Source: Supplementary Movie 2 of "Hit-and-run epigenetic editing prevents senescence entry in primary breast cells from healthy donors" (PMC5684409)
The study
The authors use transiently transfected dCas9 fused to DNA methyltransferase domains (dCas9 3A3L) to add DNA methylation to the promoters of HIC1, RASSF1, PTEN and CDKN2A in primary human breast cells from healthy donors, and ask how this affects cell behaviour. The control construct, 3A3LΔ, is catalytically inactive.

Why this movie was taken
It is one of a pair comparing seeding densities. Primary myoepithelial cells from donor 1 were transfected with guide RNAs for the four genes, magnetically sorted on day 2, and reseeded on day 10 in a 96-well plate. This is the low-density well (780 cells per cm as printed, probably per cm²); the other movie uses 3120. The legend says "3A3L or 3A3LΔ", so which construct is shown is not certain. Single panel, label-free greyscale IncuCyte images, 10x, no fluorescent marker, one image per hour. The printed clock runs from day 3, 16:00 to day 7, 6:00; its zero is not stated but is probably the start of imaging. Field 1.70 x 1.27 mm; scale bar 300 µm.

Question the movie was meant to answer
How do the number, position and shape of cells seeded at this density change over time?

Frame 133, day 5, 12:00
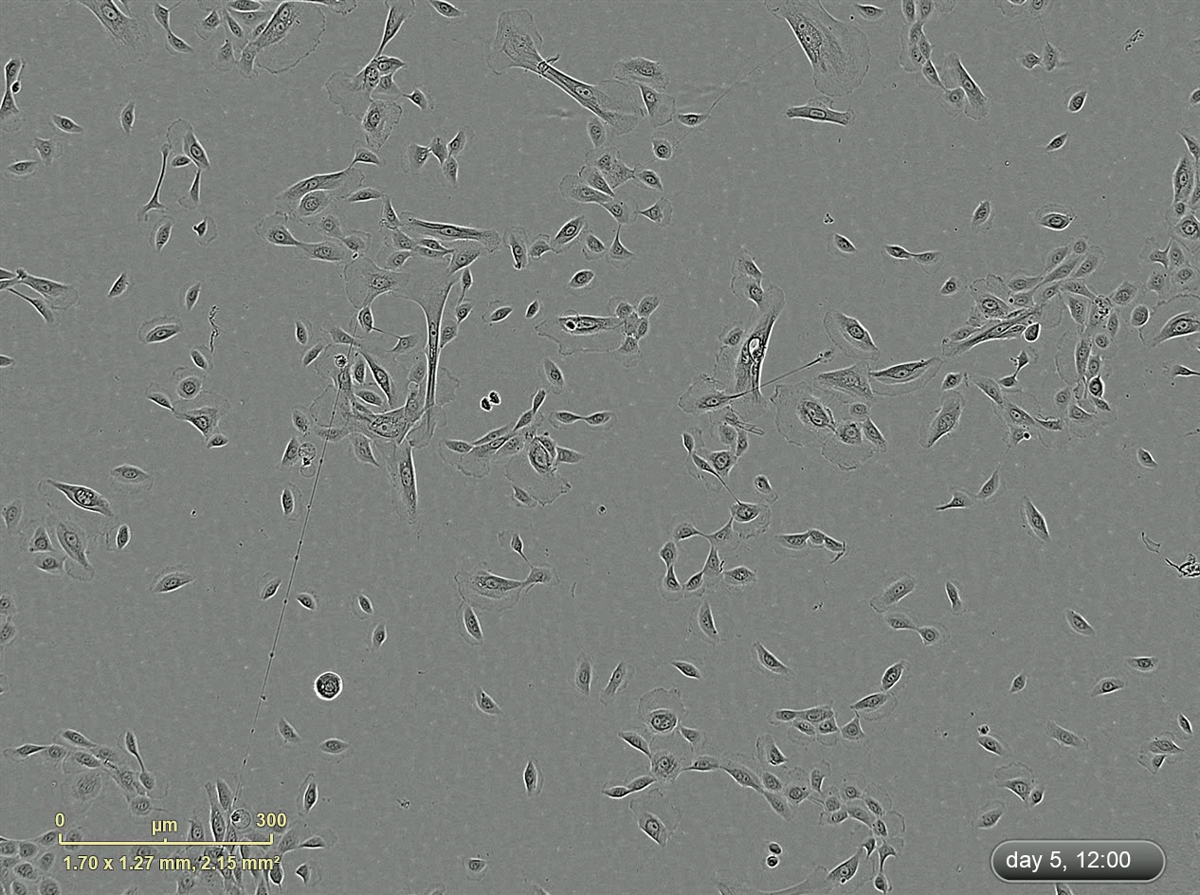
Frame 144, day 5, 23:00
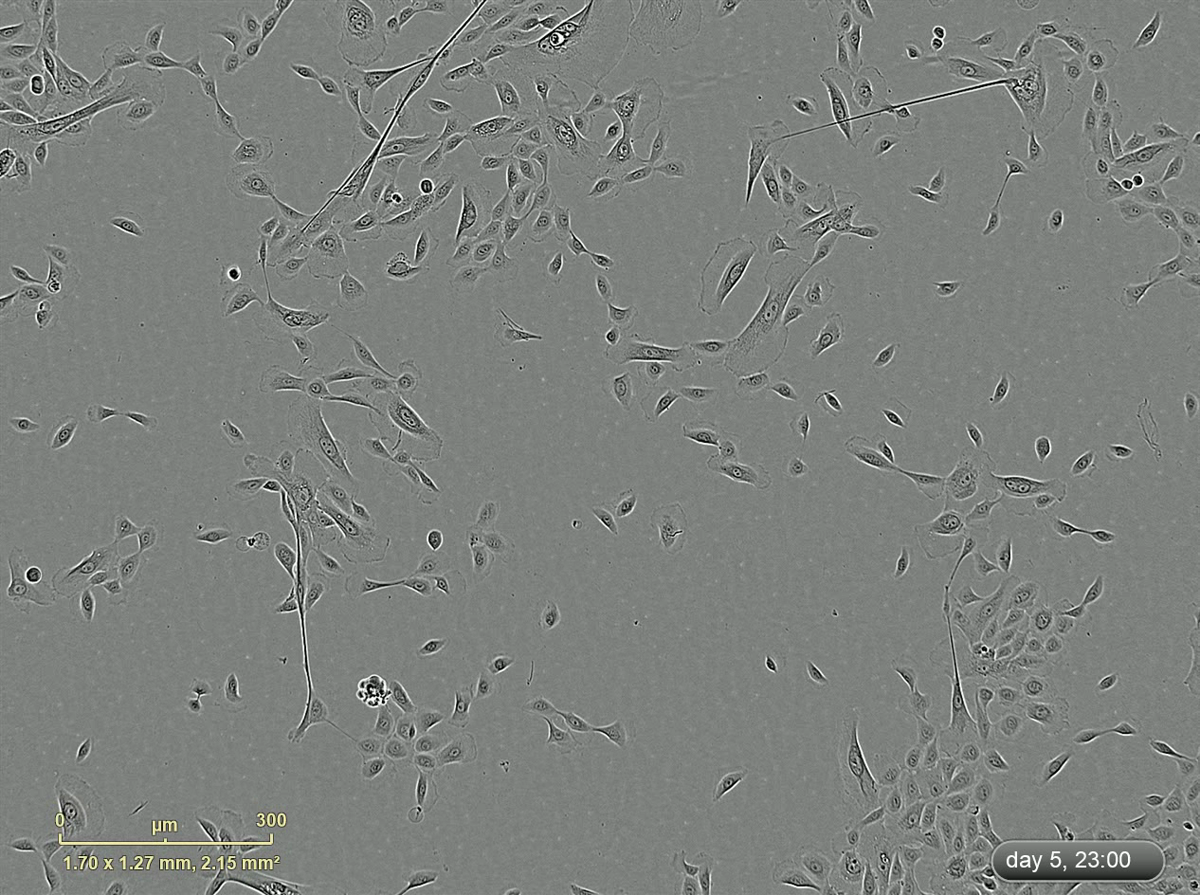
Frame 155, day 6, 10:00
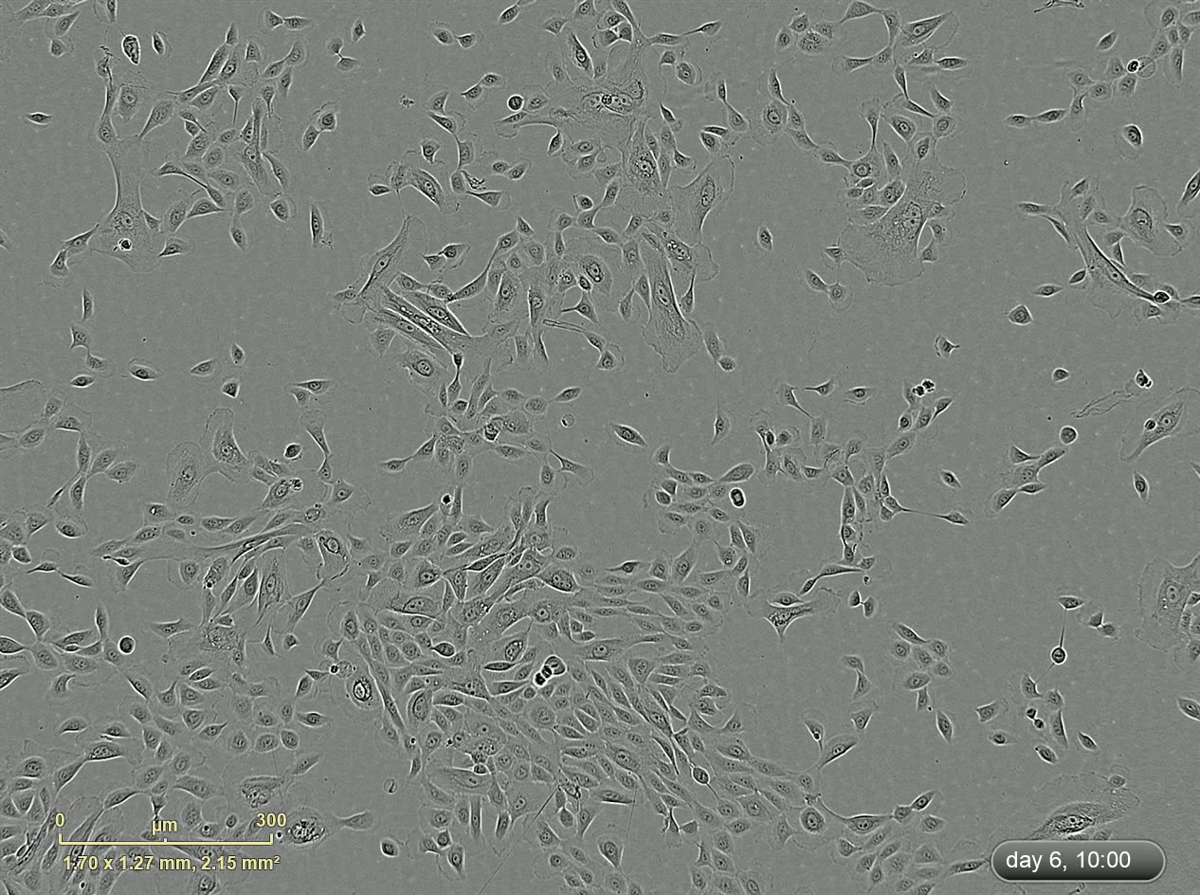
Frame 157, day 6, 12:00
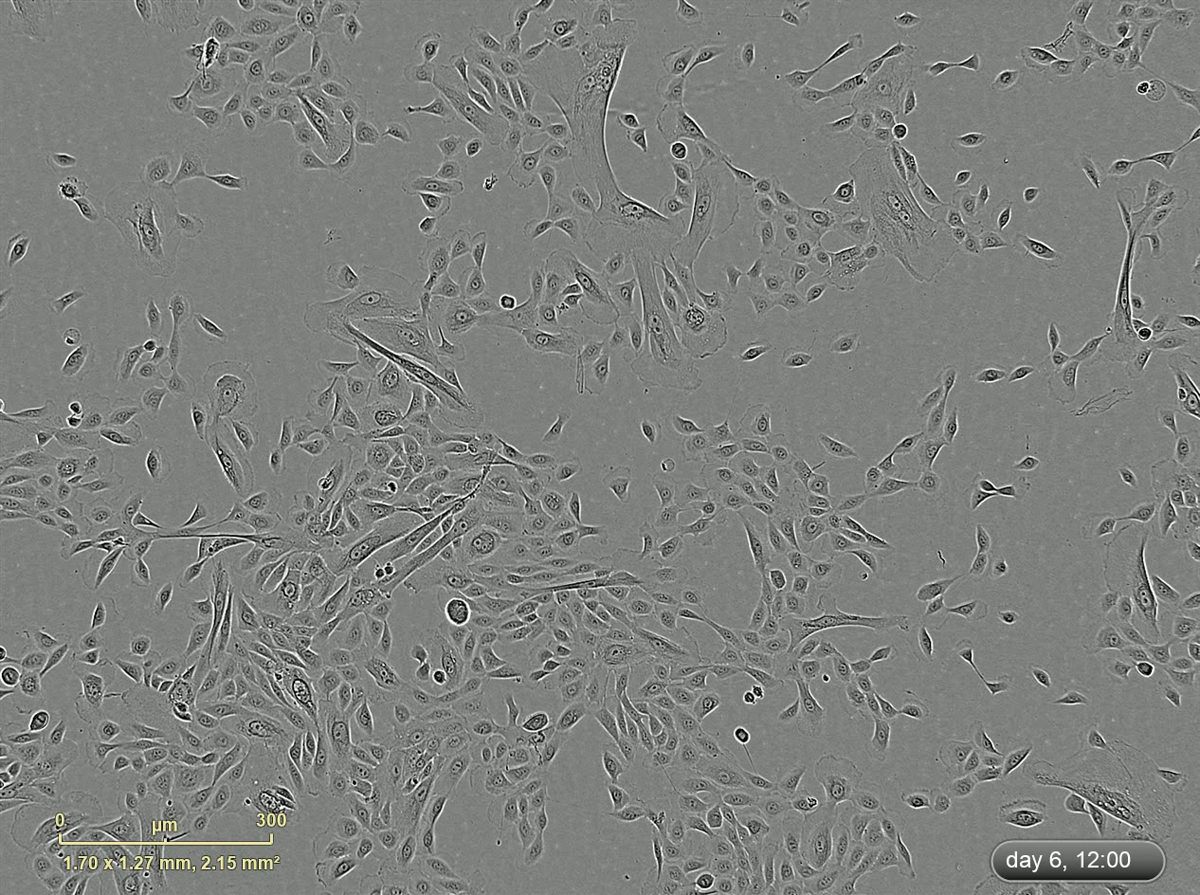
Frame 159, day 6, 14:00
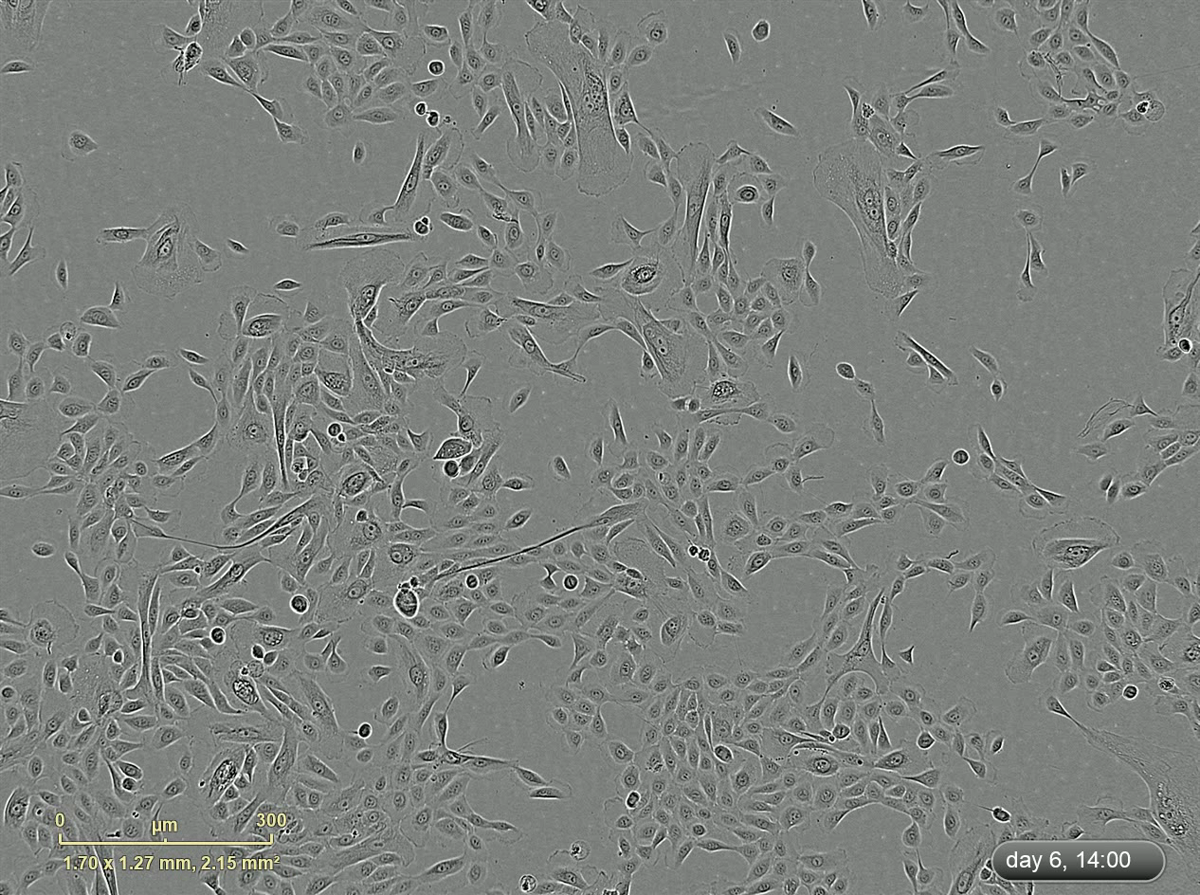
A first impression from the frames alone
A giant stays round for at least ten hours, blebs, then apparently respreads as one cell. Seen: a spread large cell becomes a sphere about 40 µm across, stays round from day 5, 12:00 to 22:00 with an increasingly uneven interior, is a bleb cluster at 23:00, and within an hour a single flattening, vacuolated cell occupies the site and stays attached through day 6, 10:00. No daughters are visible. Known: human mitosis usually takes about an hour, and slippage from a stalled mitosis can produce polyploid cells. Inference: this could be one route by which giants form or persist without drug treatment. Reversible blebbing after ten hours also warns that blebbing in label-free movies cannot be scored as death. Identity across the 22:00 to 0:00 gap rests on position alone.

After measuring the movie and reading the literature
Giant cell balls up ten hours, flattens undivided
One very large human breast cell rounded up for about ten hours, bubbled at its surface, and then flattened again as one vacuole-filled cell without visibly dividing; this may be a failed attempt at division or a temporary loss of grip on the dish, and the movie cannot tell which.

What cannot be tested comes first: nothing here shows chromatin, so whether this cell was in mitosis is unknown.

What is seen is one event. A very large, flat, vacuolated breast cell in the low-density well became a sphere, stayed round in eleven consecutive hourly images, was a bleb cluster in the next, and one hour later was a single flat cell that stayed single for at least ten more hours. The dark body is about 30 µm wide; 40 µm includes the optical halo.

Identity across the bleb frame is better than the first reader feared. Bright discs appear inside the sphere from about frame 140 and bright vacuoles fill the respread cell. The steps across the gap, about 21 and 32 µm, lie within earlier ones. No large vacuolated cell was near enough to replace it, and no freed sphere is visible afterwards.

Of seven giants followed while round in this movie, only this one exceeded three images. One of the other six clearly left two cells (99 spread, 100 round, 101 two cells); one became a bleb cluster just before the movie ended; the other four outcomes were not established.

Mitosis that failed is the best single reading, at about even odds. The earlier nucleus is not recognisable in the sphere, and blebbing with fast respreading suits mitotic exit. Against it, no chromosome plate or furrow is resolved, the later nucleus is hidden, vacuoles are present throughout, and the sphere was loose enough to be moved 44 µm in an hour.

The other movie strengthens the rival, loss of grip by a non-dividing cell. Of five large spheres followed after reseeding, two were spread by frame 3, but one stayed round for at least eight images and one for ten, the latter then flattening within an hour and rounding again at frame 14. Long roundness and sudden flattening therefore need no mitosis. Those cells had just been reseeded, which keeps the question open.

The paper uses the movies for growth and clustering only. Supplementary Figure 6d marks both as active 3A3L wells, so there is no inactive control and nothing can be attributed to methylation.

Drug-free mitotic arrest and slippage to a surviving multinucleate cell is published in primary human fibroblasts with active Ras; in mammary cells the published route is mainly failed cytokinesis. What is left as new is one unlabelled example in another cell type. Chromatin imaging every few minutes would decide.

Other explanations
1) Interphase rounding/loss of adhesion with recovery, in a stressed vacuolated cell: about 38%. For: vacuoles throughout; loose hold; of 5 large spheres followed in Movie 1, two were spread by frame 3, one was last seen as a separate sphere at frame 4, one was round through at least 8 and one through 10; the last spread in one hour and re-rounded three images later. Against: those had just been reseeded, whereas this cell let go in an expanding culture. 
2) Recovery from early apoptosis: about 6%. For: bleb cluster at 144, small dark fragments beside the cell at 145-150. Against: ten quiet hours first, immediate respreading. 
3) Identity swap: about 3%. Against: vacuoles, no candidate nearby, no freed sphere. 
4) Division with one daughter hidden or departed: about 3%. Small cells lie nearby at 145 but resemble the neighbours already there at 143-144; not individually tracked. 
5) Artefact or splice: excluded for these frames.

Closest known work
Nearest, PMC4562906 (opened): primary human fibroblasts with oncogenic Ras; spontaneous prolonged mitotic arrest and slippage, with vigorous cell movement, gives surviving multinucleate senescent cells. Same: no drug, long rounding, one surviving cell, primary human cells. Differs: lamin A marker and many cells; fibroblasts; Ras; not found in their controls. Left as new here: at most one unlabelled event in an edited breast myoepithelial culture. 
PMC3343085 (opened): human mammary epithelial cells become polyploid by cytokinesis failure with chromatin bridges; most judged incompatible with slippage. Same tissue, different route. 
PMC3006339 (opened by search terms, no match for bleb/spread): slippage or death in drug-arrested cells. 
Abstracts only: PMC2834648, slippage in non-cancer cells under a microtubule drug; PMC7073004 and PMC12610564, recovery after apoptosis-like change misread as death; PMC13672370, slippage as a genome-doubling route. 
Source PMC5684409 (opened): not mentioned.

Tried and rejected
Full-resolution ring detection timed out with no output; rerun at half resolution. Phase correlation for stage drift: correlations about 0, not usable. Automatic tracking split the candidate, so duration was read by eye. Areas with merged masks discarded. Detection of large spheres was not run on Movie 1; its five spheres were followed by eye. A second bleb case (sphere 173, blebs 174, large sphere 175) looked like a repeat but the movie ends and identity is unsure; it is not counted. Small r=8 tracks of up to 18 frames sit at fixed places and are probably debris. My first draft said giants in this well divide and that most Movie 1 spheres spread within a few hours; counting supports only 1 of 6 and 2 of 5, so both were narrowed and mitosis was lowered from 60% to 50%.

